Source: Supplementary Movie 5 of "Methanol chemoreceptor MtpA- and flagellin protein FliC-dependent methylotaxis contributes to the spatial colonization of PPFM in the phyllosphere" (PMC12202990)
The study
The authors follow Methylobacterium sp. strain OR01, a pink-pigmented bacterium that grows on methanol, on its host plant red perilla, and test whether flagellin genes and a methanol chemoreceptor gene matter for where it lives on the plant.

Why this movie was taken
It is part of the motility analysis of a mutant (ΔfliC-triple) in which the three flagellin genes fliC1, fliC2 and fliC3 are deleted; a companion movie shows wild-type cells. Cells were grown on minimal medium with 0.5% methanol and transferred to a glass slide; no plant is present. Single panel, greyscale transmitted-light view; cells look dark or bright depending on focus. Coloured dots (cyan, magenta, green, blue, red) sit on five cells in the first frame; they are not fluorescence and probably mark the five cells the authors monitored from 0.68 to 6.48 s. Recorded for about 10 s; no clock is printed, and many frames in the file are repeats. Scale bar 20 µm.

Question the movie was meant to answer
How, if at all, do cells without these flagellin genes move in liquid?

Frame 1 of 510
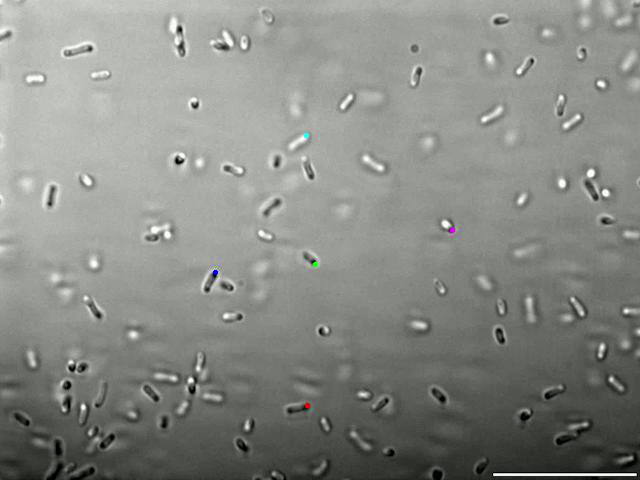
These are rod-shaped *Methylobacterium* cells suspended in liquid, a bacterium that in nature lives on leaf surfaces and feeds on methanol released by the plant. In swimming bacteria generally, a membrane-embedded rotary motor driven by ion flow turns a long helical filament built from thousands of flagellin subunits, and chemoreceptors bias that rotation so cells move toward favourable chemicals. With fliC1, fliC2 and fliC3 deleted, these cells should lack the filament, so even if the motor is still assembled and turning, it would have no propeller. The filament itself is far too thin to see here, so movement has to serve as the readout. A swimmer should cover many micrometres per second along its long axis, whereas a passive rod this size should only jiggle and slowly rotate, or drift along with its neighbours in any flow.

The mutants look like intact single rods, mostly about 2–4 µm long, with a few touching in pairs or small clusters, some perhaps recently divided. They point in all directions, some are seen end-on, and many lie blurred above or below focus, so they are spread through the liquid's depth. Their size and shape match wild-type cells in the companion movie, so losing the flagellins has not grossly altered the cell body; one still frame cannot show growth, or whether any cell moves.

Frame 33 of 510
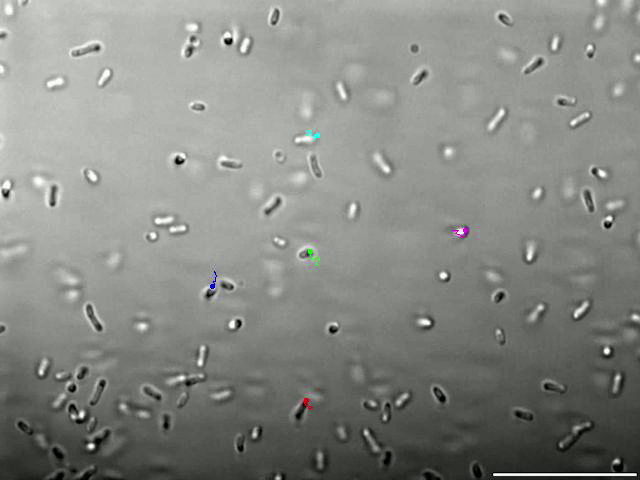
Without their flagellin filaments, the cells jostle and turn in place rather than swim, which is what thermal collisions with water molecules would do to a passive rod. All five marked cells stay within about 2 µm of their starting points, less than a body length, over roughly 0.6 s if playback is real time. Their short trails are kinked, and because each marker sits near a cell pole, part of the trail comes from rotation: the lowest marked cell swings tens of degrees while that pole barely advances.

Other rods tip end-on or back to lying flat, in no common direction. Many upper cells also shift about 1 µm the same way, suggesting weak flow, while a few barely move and may be stuck to the glass. I see no long-axis runs, though this interval is too short to rule out slow movement.

One cluster I took as touching cells has loosened into separate rods, so it was probably only overlapping in depth.

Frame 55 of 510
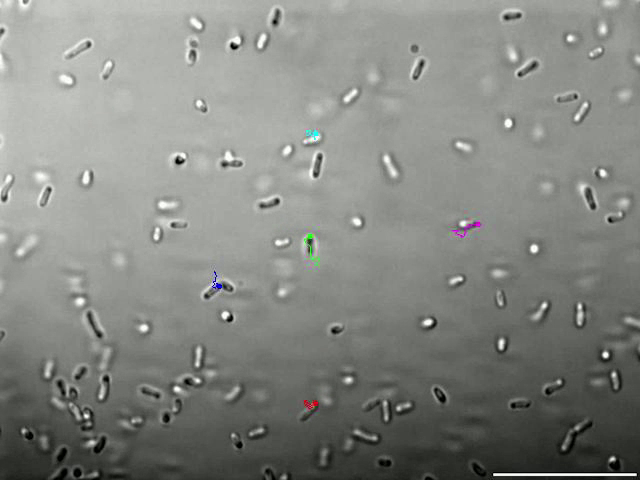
The mutant cells keep wandering and turning without sustained travel, as expected if thermal collisions drive them. The magenta- and green-marked poles each advance about 2 µm, the largest marked shifts, but mostly because their rods swing from tilted or nearly end-on to lying flat. Their cell centres move less, so this is rotation rather than a propelled run.

The direction of turning also reverses. A long rod near the lower left rocks about 20–30° one way and back while staying in place, whereas several short rods tip through much larger angles. That fits passive rotation, because rotational drag rises steeply with length; a cell spun by a surface-stuck flagellum would probably turn more steadily.

Upper cells jitter in mixed directions, but about four in five still end farther the same way as before, by some 0.7 µm on average. The weak flow therefore continues, stronger there than in the lower field, and it carries rods whichever way they point. At the lower right, two end-to-end rods flex at their junction but stay together, probably daughters not yet separated.

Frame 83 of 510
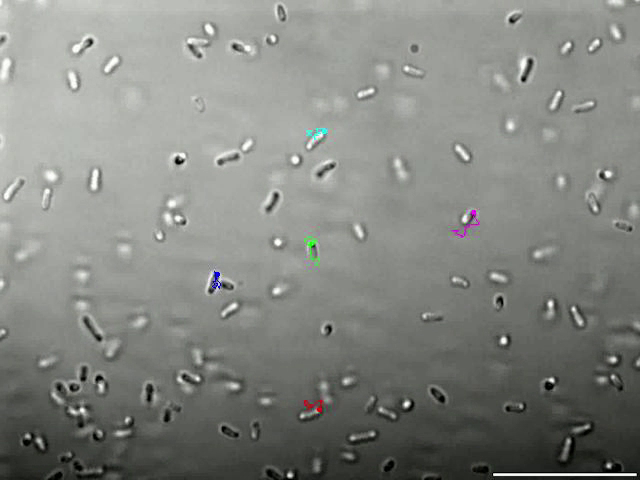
The mutant cells' movement now partly undoes itself, as expected when random thermal kicks push them and no flagellar propeller holds a course. Over roughly another half second, the green-marked pole falls back about 1 µm, cancelling part of its earlier advance. The magenta-marked pole doubles back as its rod swings from nearly flat to steep while its centre shifts only about 1 µm.

The blue-marked rod pivots beside a nearly motionless partner, first flattening, then swinging back past its starting angle. The partner is probably stuck to the glass, and the changing contact suggests two touching cells rather than a rigid joint. A turning motor could also reverse, but the uneven swing fits thermal rocking better.

An upper rod shortens as it tips toward end-on, then lies flat at a new angle, showing rotation through depth. One upper-left cell neither moves nor turns, so it is probably stuck. Free neighbours still shift about 1–2 µm without straight runs; in the upper field most of them keep drifting with the weak flow, by some 0.6 µm on average, while lower cells show no such bias.

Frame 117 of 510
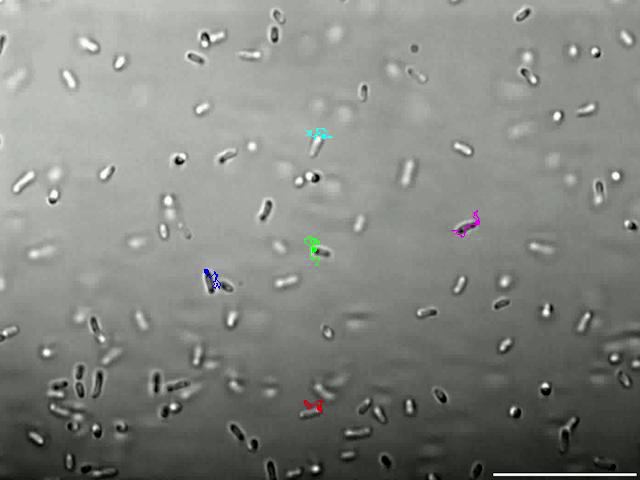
The mutant cells still turn far more than they travel, and the size of both movements fits thermal motion. In water, a passive rod of 2–3 µm should rotate roughly 25–40° and shift a bit under 1 µm in the 0.7 s or so that has passed, if playback is real time.

The green-marked rod swings about 70° around its marked pole, a large turn but plausible for a short, tilted rod, while its centre moves only about 1 µm. The red-marked rod hardly moves. A rod just below the cyan-marked cell tips progressively from lying flat to end-on, and the long lower-left rod tilts too, so even long cells rotate through depth.

The blue-marked rod continues its swing past its fixed partner, now leaning the opposite way. Their contact has shifted to its lower pole, which strengthens the case for separate, touching cells. Upper-field neighbours drift about 0.8 µm together on average, in the same direction as before, on top of their random shifts. That is flow rather than swimming, because it ignores which way each rod points, and no cell makes a run along its long axis.

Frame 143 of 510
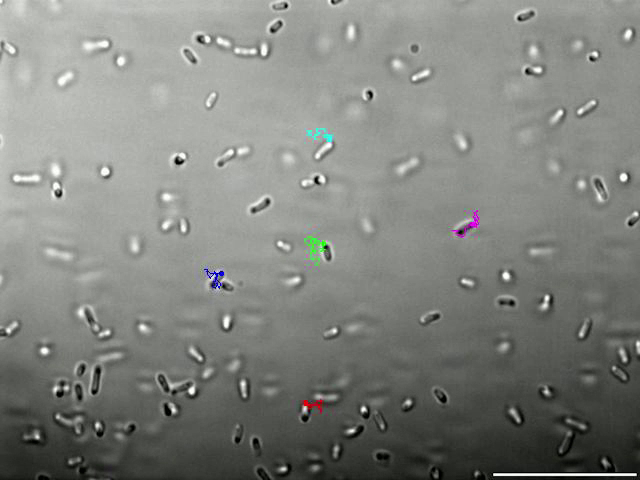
The mutant cells keep reversing and cancelling their own movements, which is what thermal rotation predicts. The blue-marked rod shows this most clearly: over roughly half a second it swings back through upright, its marked pole returning about 2 µm while the lower pole stays close to the fixed partner. A motor could also reverse, but nothing here requires one.

The red-marked rod, nearly still before, swings late in the interval from almost flat to upright, yet its centre shifts only about 1 µm. The green-marked rod turns some 60° with even less displacement, while the long lower-left rod barely rotates, again fitting steeper rotational drag on longer cells.

Four upper rods now look like a chain, but they wandered into line from separate positions, the last coming up into focus. The lower-right pair, which I called probable daughters, now lies almost at right angles, so they may simply be neighbours. No cell makes a sustained long-axis run.

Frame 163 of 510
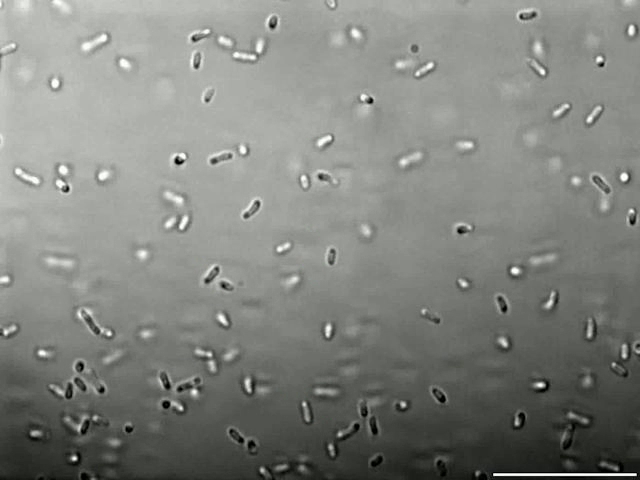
The mutant cells still do only what a passive rod would do, and the end of the markers during this interval lets the five monitored paths be judged as a whole. Each marked pole's whole trail folds within a patch roughly 3–4.5 µm across, little more than one body length, even with the pole's swing included. The cyan-marked trail is the longest and is stretched along the shared drift, so flow explains part of it. Swimming wild-type cells in the companion movie cover such a distance in one or two successive images. If the marked stretch lasted the stated 5.8 s, playback runs nearly twice as fast as real time, so my earlier intervals were too short and true movement is slower still.

The blue-marked rod now lies clear of its still partner, with liquid between them, confirming two separate cells. The four-rod chain is also opening as its members drift and turn independently. The green-marked rod tilts one way and swings back, while the red-marked rod settles flatter with its centre nearly fixed. The lower-right pair shifts about 1 µm together, so a link there remains possible.

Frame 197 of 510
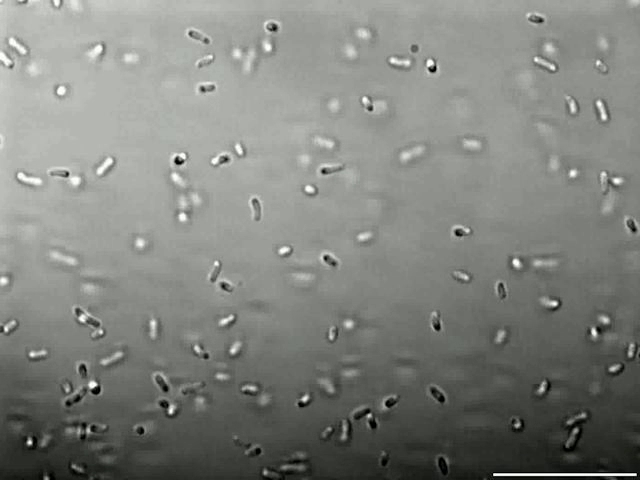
The mutant cells are still being shuffled by thermal motion in all three dimensions, with no sign that another form of motility replaces the missing flagella. Two members of the four-rod chain have blurred as they moved out of the focal plane, while a rod elsewhere came up into focus, so cells change depth as randomly as they move sideways.

Free rods keep reversing. One near the right edge tips through upright to lean the opposite way and then back, with its centre shifting about half a micrometre; the blue-marked rod swings toward its partner and away again.

That partner and the stuck upper-left cell have stayed put. They therefore show no surface crawling of the kind pili drive in some other bacteria, and they argue against stage drift. The lower-right pair straightens from its near right angle yet stays together, which favours a flexible link, perhaps between daughters.

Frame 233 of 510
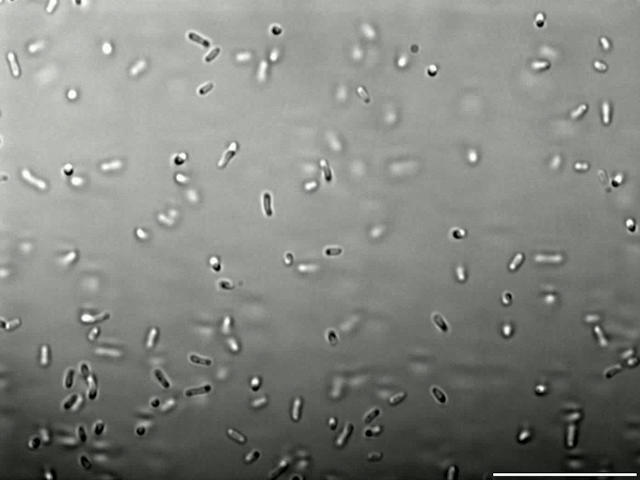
One mutant cell seems to settle onto the glass while the others go on tumbling, so these cells can reach a surface without swimming. The upper-left rod, free to turn and drift since the start, first lies flat, then tips up and ends the interval standing end-on, with its centre shifting only about 1 µm. That would fit a first hold by one pole after random diffusion, though a free rod can also pass through end-on by chance.

Elsewhere, thermal swings sometimes run far in one direction. A rod in the upper centre turns progressively through roughly 90°, yet its centre shifts under 1 µm. Tilt through depth exaggerates such angles, and a cell spun by a tethered flagellum would probably keep circling. The mid-field rod to its left leans one way and then the other while drifting about 1.5 µm.

The blue-marked rod rocks through upright, then tips toward end-on, while its partner remains fixed. Two nearby rods drift into line and look like one long cell, which is overlap or contact, as growth is far slower. One member of the lower-right pair blurs while the other stays sharp, leaving any link unsettled. No free cell makes a directed run.

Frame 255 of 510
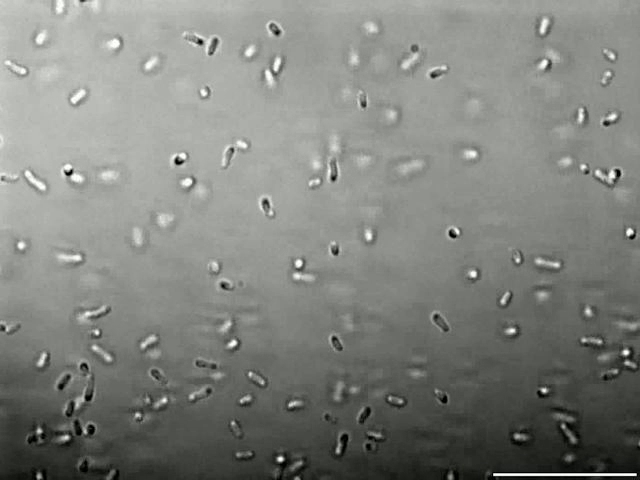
The rod that tipped onto its end now looks attached to the glass by one pole, as it holds the same spot and pose from image to image while free cells around it keep moving. Diffusion alone probably brought it there; no flagellar filament should have been needed, although the adhesive itself cannot be seen.

Free cells keep losing their heading to thermal rotation, so nothing they sense could be turned into directed travel. A mid-field rod swings steadily from flat to nearly upright, appearing shorter as it tilts, while its centre moves about 0.5 µm. One upper-left rod turns upright and then tips end-on, while another goes from end-on to flat. Such opposite changes argue against a common turning bias, even though upper cells still drift together by some 0.6 µm. What I take to be the blue-marked rod passes through end-on and fades out of focus, while its partner stays fixed.

In the upper field, a second rod becomes distinct beside the pole of a tilted one, supporting chance overlap there. The lower-right neighbours seem to part slightly, weakening the case for a link. Again, no cell makes a long-axis run.

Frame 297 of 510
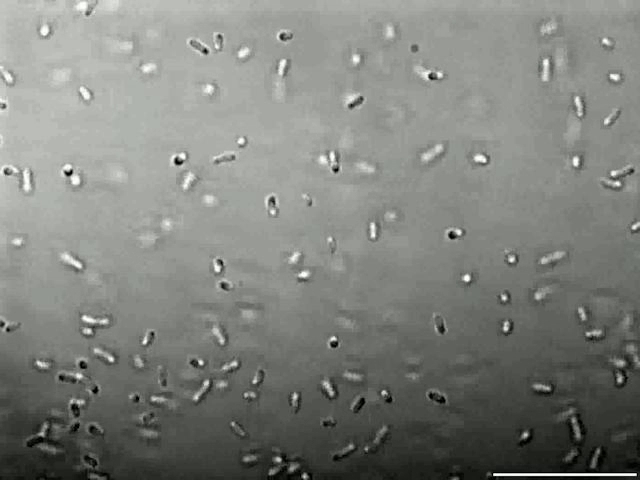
Thermal rotation keeps reorienting these mutant cells without moving them along, as expected for bodies with no working propeller. A mid-sized rod in the lower field swings from one diagonal through upright to the opposite one, about 70°, yet its centre ends almost where it began. Another tips from lying flat to end-on, again nearly in place. Some rods turn clockwise and others counterclockwise, and one long rod right of centre goes upright and then leans back, so neither a shared flow nor a common rotary drive is needed.

What I take to be the blue-marked rod regains focus beside its fixed partner, so its earlier fade was a reversible excursion in depth.

The roughly 4 µm rod at the left edge turns about 45°, more than long rods did earlier. That is large for one nominal 0.8 s interval, but it rocks on the way, and tilt in depth or slower true timing could account for it. No cell makes a long-axis run.

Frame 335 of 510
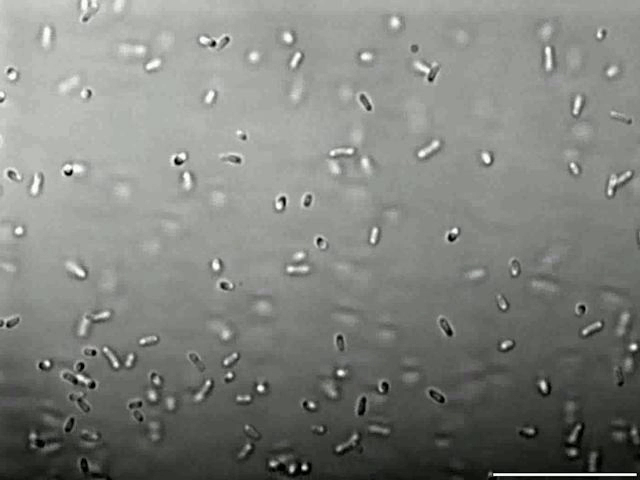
A second mutant cell stops moving against the glass, while thermal rotation still turns the free ones in opposite senses with no sign of a shared drive. This short rod at the left margin had been swinging about one pole; early in the interval it shifts its tilt once more, then holds one tilted pose. That looks like a loose polar hold becoming firm, though I infer the contact only from its stillness.

In the upper centre, one rod turns counterclockwise through nearly 90° while a neighbour below swings clockwise from upright to flat, and each centre shifts only about 1–2 µm. Another upper rod goes from upright to flat and then partly back, and a rod at the left of the field swings toward upright and returns almost to its starting angle.

A short cell parts from a flat-lying rod in the lower left and moves roughly 3 µm. It slows on the way, changes focus and orientation, and travels across the direction of the shared drift, so chance diffusion explains it better than flow or a propelled run. Such outliers are expected among dozens of cells. The two cells stuck earlier in the upper left remain fixed, so the stage has not shifted.

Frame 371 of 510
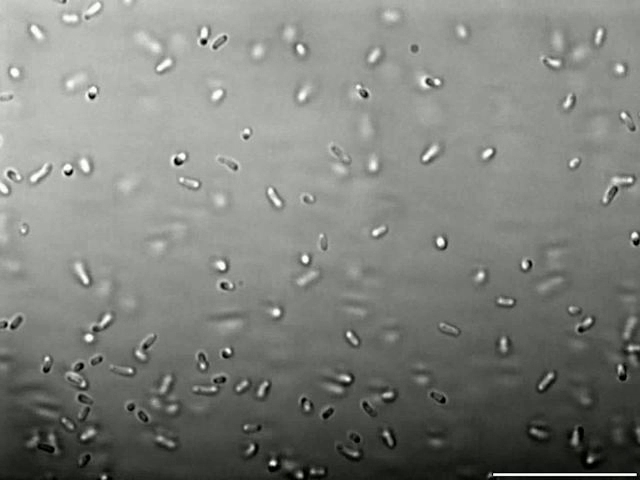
Thermal rotation still accounts for what the mutant cells do, and the way turns start and stop argues against a steadily running motor. In the lower left, a rod of about 3.5 µm swings some 50° to lie flat in the first half of the interval, then stays there with its centre almost unmoved. A slightly shorter rod nearby turns about as far mostly later, while drifting about 2 µm. These are again large turns for long cells in a nominal 0.7 s, so my earlier contrast between long and short rods is only a tendency, and true time may be longer.

Reversals continue: a cell beside a fixed neighbour goes from nearly end-on to flat and back.

Contacts form and break by chance. One of two touching lower-left rods tips end-on and separates, while a short cell wanders about 2 µm until it overlaps a turning rod. Cells that appear stuck hold their places, and no free cell makes a long-axis run.

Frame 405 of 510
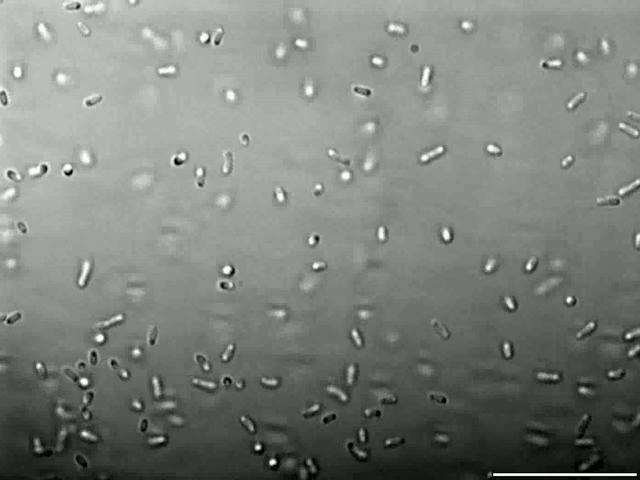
Thermal motion still accounts for how the mutant cells turn, while a weak shared flow goes on carrying them the same way as in earlier intervals. Many free rods end about 0.5–1 µm farther in that direction, roughly 0.5 µm on average in the upper field and less lower down, while a few shift the opposite way and the stuck cells hold still. Flow in the liquid explains this better than propulsion, because it is unrelated to which way the rods point.

Turning remains independent. Two neighbours near the right edge first line up, then splay as one turns clockwise and the other counterclockwise. The cell beside a fixed partner again goes from end-on to tilted and back, and an upper-centre rod swings flat and then partly returns. A rod of 3–4 µm in the left field leans over by about 40°, with its centre shifting under 1 µm.

In the lower left, two overlapping cells part to about 3 µm apart, so they were not firmly joined. No free cell makes a long-axis run.

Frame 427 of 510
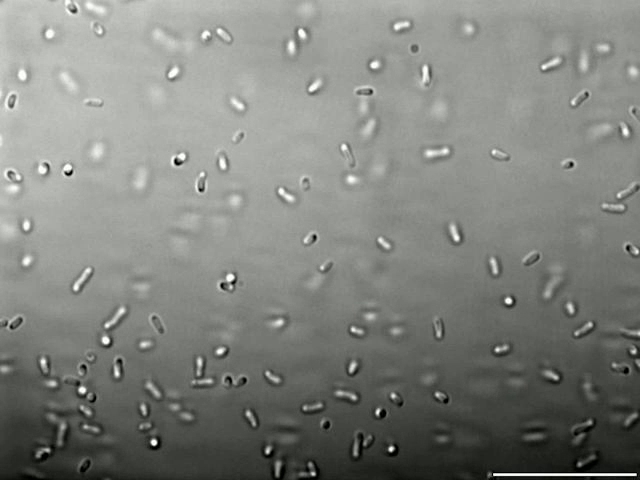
The mutant cells keep tumbling in three dimensions, and some apparent large turns are partly an effect of seeing them in projection. A rod in the right field goes from upright to flat by passing through end-on, its centre shifting under 1 µm. When a rod points nearly along the line of sight, a modest thermal tilt can swap its apparent direction, so it need not have turned 90°. Some of the large swings I noted earlier may be overestimates for the same reason.

In the lower left, a short cell tips from end-on to flat and back beside a rod of about 4 µm, which itself turns only some 30°. Nearby, a rod wanders until its pole touches a flat-lying one, another chance contact.

Free cells shift about 0.5–1.5 µm, and beneath that scatter the shared drift persists: about three in four upper cells end farther the same way, by some 0.5 µm on average. The stuck upper-left cells hold still, so the liquid is moving and not the stage. No cell makes a long-axis run.

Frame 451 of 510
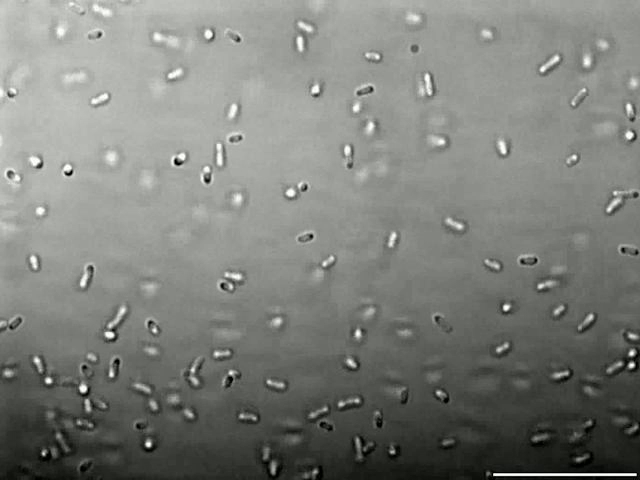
The mutant cells still rotate with little memory of their previous motion, the mark of thermal kicks rather than a steady motor. The rod of about 4 µm in the left field shows this: it leans roughly 25° flatter over the first half of the interval, then swings back past its starting angle to nearly upright, its centre shifting under 1 µm.

Touching cells also turn separately. In the lower left, a T-shaped pair folds into a bent V as the flat member swings and foreshortens, so contact does not lock them rigidly together, though loose adhesion remains possible. The cell beside a fixed partner stays end-on for most of the interval and then tips flat.

Other rods turn from upright to flat or from flat to end-on. One long right-of-centre rod blurs and appears shorter as it drifts about 1.5 µm sideways, across its length, opposite to what a swimming run would look like. The stuck upper-left cells hold still.

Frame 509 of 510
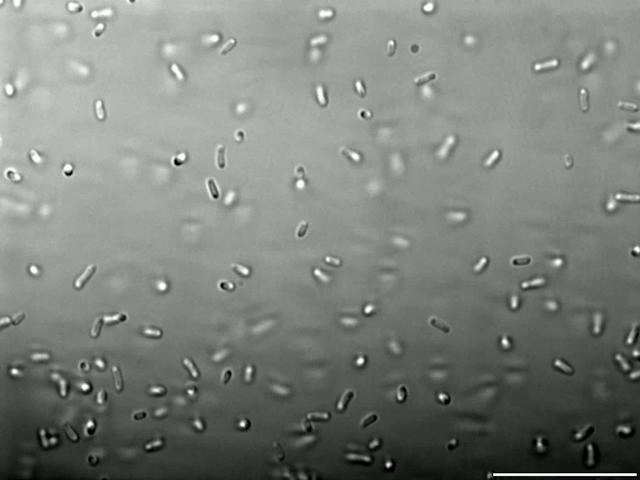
To the end, the mutant cells behave as passive rods that thermal collisions turn and jostle and a weak flow carries, with no sign of propulsion. The rod of about 4 µm in the left field leans one way through upright, then swings back to lean well over the other way, while its centre stays within about 0.5 µm. An upper-left rod also tips from steeply tilted to flat and turns through upright, drifting only about 2 µm.

The V-shaped pair in the lower left comes apart, so it was probably only touching. Just above it, a short cell tips up from end-on and swings around the pole of a long rod but remains in contact, perhaps a loosely joined daughter. The stuck cells hold still, including the two that settled during the movie.

Across the movie no free cell makes a long-axis run, whereas a minority of wild-type cells in the companion movie swim in long arcs, covering several micrometres between successive images. That fits loss of the flagellar filament. Attributing it firmly to the flagellins still needs complementation, and the movie cannot show how cells spread on a leaf.

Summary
In flagellated bacteria generally, a rotary motor turns a flagellin filament to push the cell, and chemoreceptors bias that rotation. These *Methylobacterium* mutants lack three flagellin genes, so they probably have no working propeller, although the filament is too thin to see here. Throughout the recording, free rods only diffuse, rotate and drift. By frame 163 (about 3.2 s nominal), the five marked poles have traced folded paths within patches of about 3–4.5 µm, partly because the rods pivot. Through frames 163 to 509 (about 3.2–10 s nominal), rods tip through end-on, leave and re-enter focus, reverse their turns, and touch or part by chance. A weak flow carries upper-field cells the same way in every interval, by some 0.3–1 µm each time and by 6–12 µm in total for cells followed longest, while attached cells stay put. Two free cells also come to rest and stay there, one standing on end by frame 233 (about 4.6 s) and one by about frame 316 (6.2 s). Nominal times are probably too short: the marked stretch would then last about 3 s, not the stated 5.8 s.

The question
The mutant cells move in liquid only passively: they jiggle, rotate in three dimensions and drift with weak flow, with no visible swimming. With the shared drift removed, mean squared displacement grows almost in proportion to time and successive steps are uncorrelated, as diffusion predicts. The implied diffusion coefficient, about 0.28 µm²/s with the authors' 5.8 s timing, is close to that expected for a rod this size in water. No mutant track exceeds 6 µm in eight successive images (0 of 358), against 24 of 392 in the wild-type companion movie, whose marked swimmers cover about 2–5 µm per image. Most wild-type cells also only jiggle, so the contrast rests on that swimming minority. The movie answers only partly why the mutants do not swim: blaming flagellin loss needs complementation, and very slow or rare motility could be missed.

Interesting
1. Attachment probably does not need these flagellins. One tilted upper-left cell stays fixed throughout, and two others are seen to arrive: an upper-left rod tips onto its end (frames 197–233) and then holds still, and a left-margin rod pivots about one pole before freezing in a tilted pose (frames 255–316). Diffusion alone can bring a cell to the glass, and the poses suggest holding by one pole. A polar polysaccharide adhesin is widespread in alphaproteobacteria, and the plant symbiont *Bradyrhizobium* attaches to roots by single poles, with adhesin genes promoting attachment (PMC12727192). In *Caulobacter*, some flagellar mutations even increase production of its polar adhesin (PMC7885107), so stickiness might be raised here. I am confident of the sticking, unsure of the mechanism. Test with lectin staining, gentle flow and wild-type landing counts.

2. Some cells stay in contact while turning separately, such as the lower-left short cell and long rod near the end. This could be a flexible link between daughters or weak adhesion; confidence is low, since other pairs parted. Test with membrane staining, growth time-lapse and dilution.

3. Some rods show contrasting bright and dark regions along their length, possibly polyhydroxybutyrate granules, a carbon store known in *Methylobacterium* (PMC2954876). Confidence is very low, because focus and tilt also alter contrast. Test with Nile red staining and focus series.

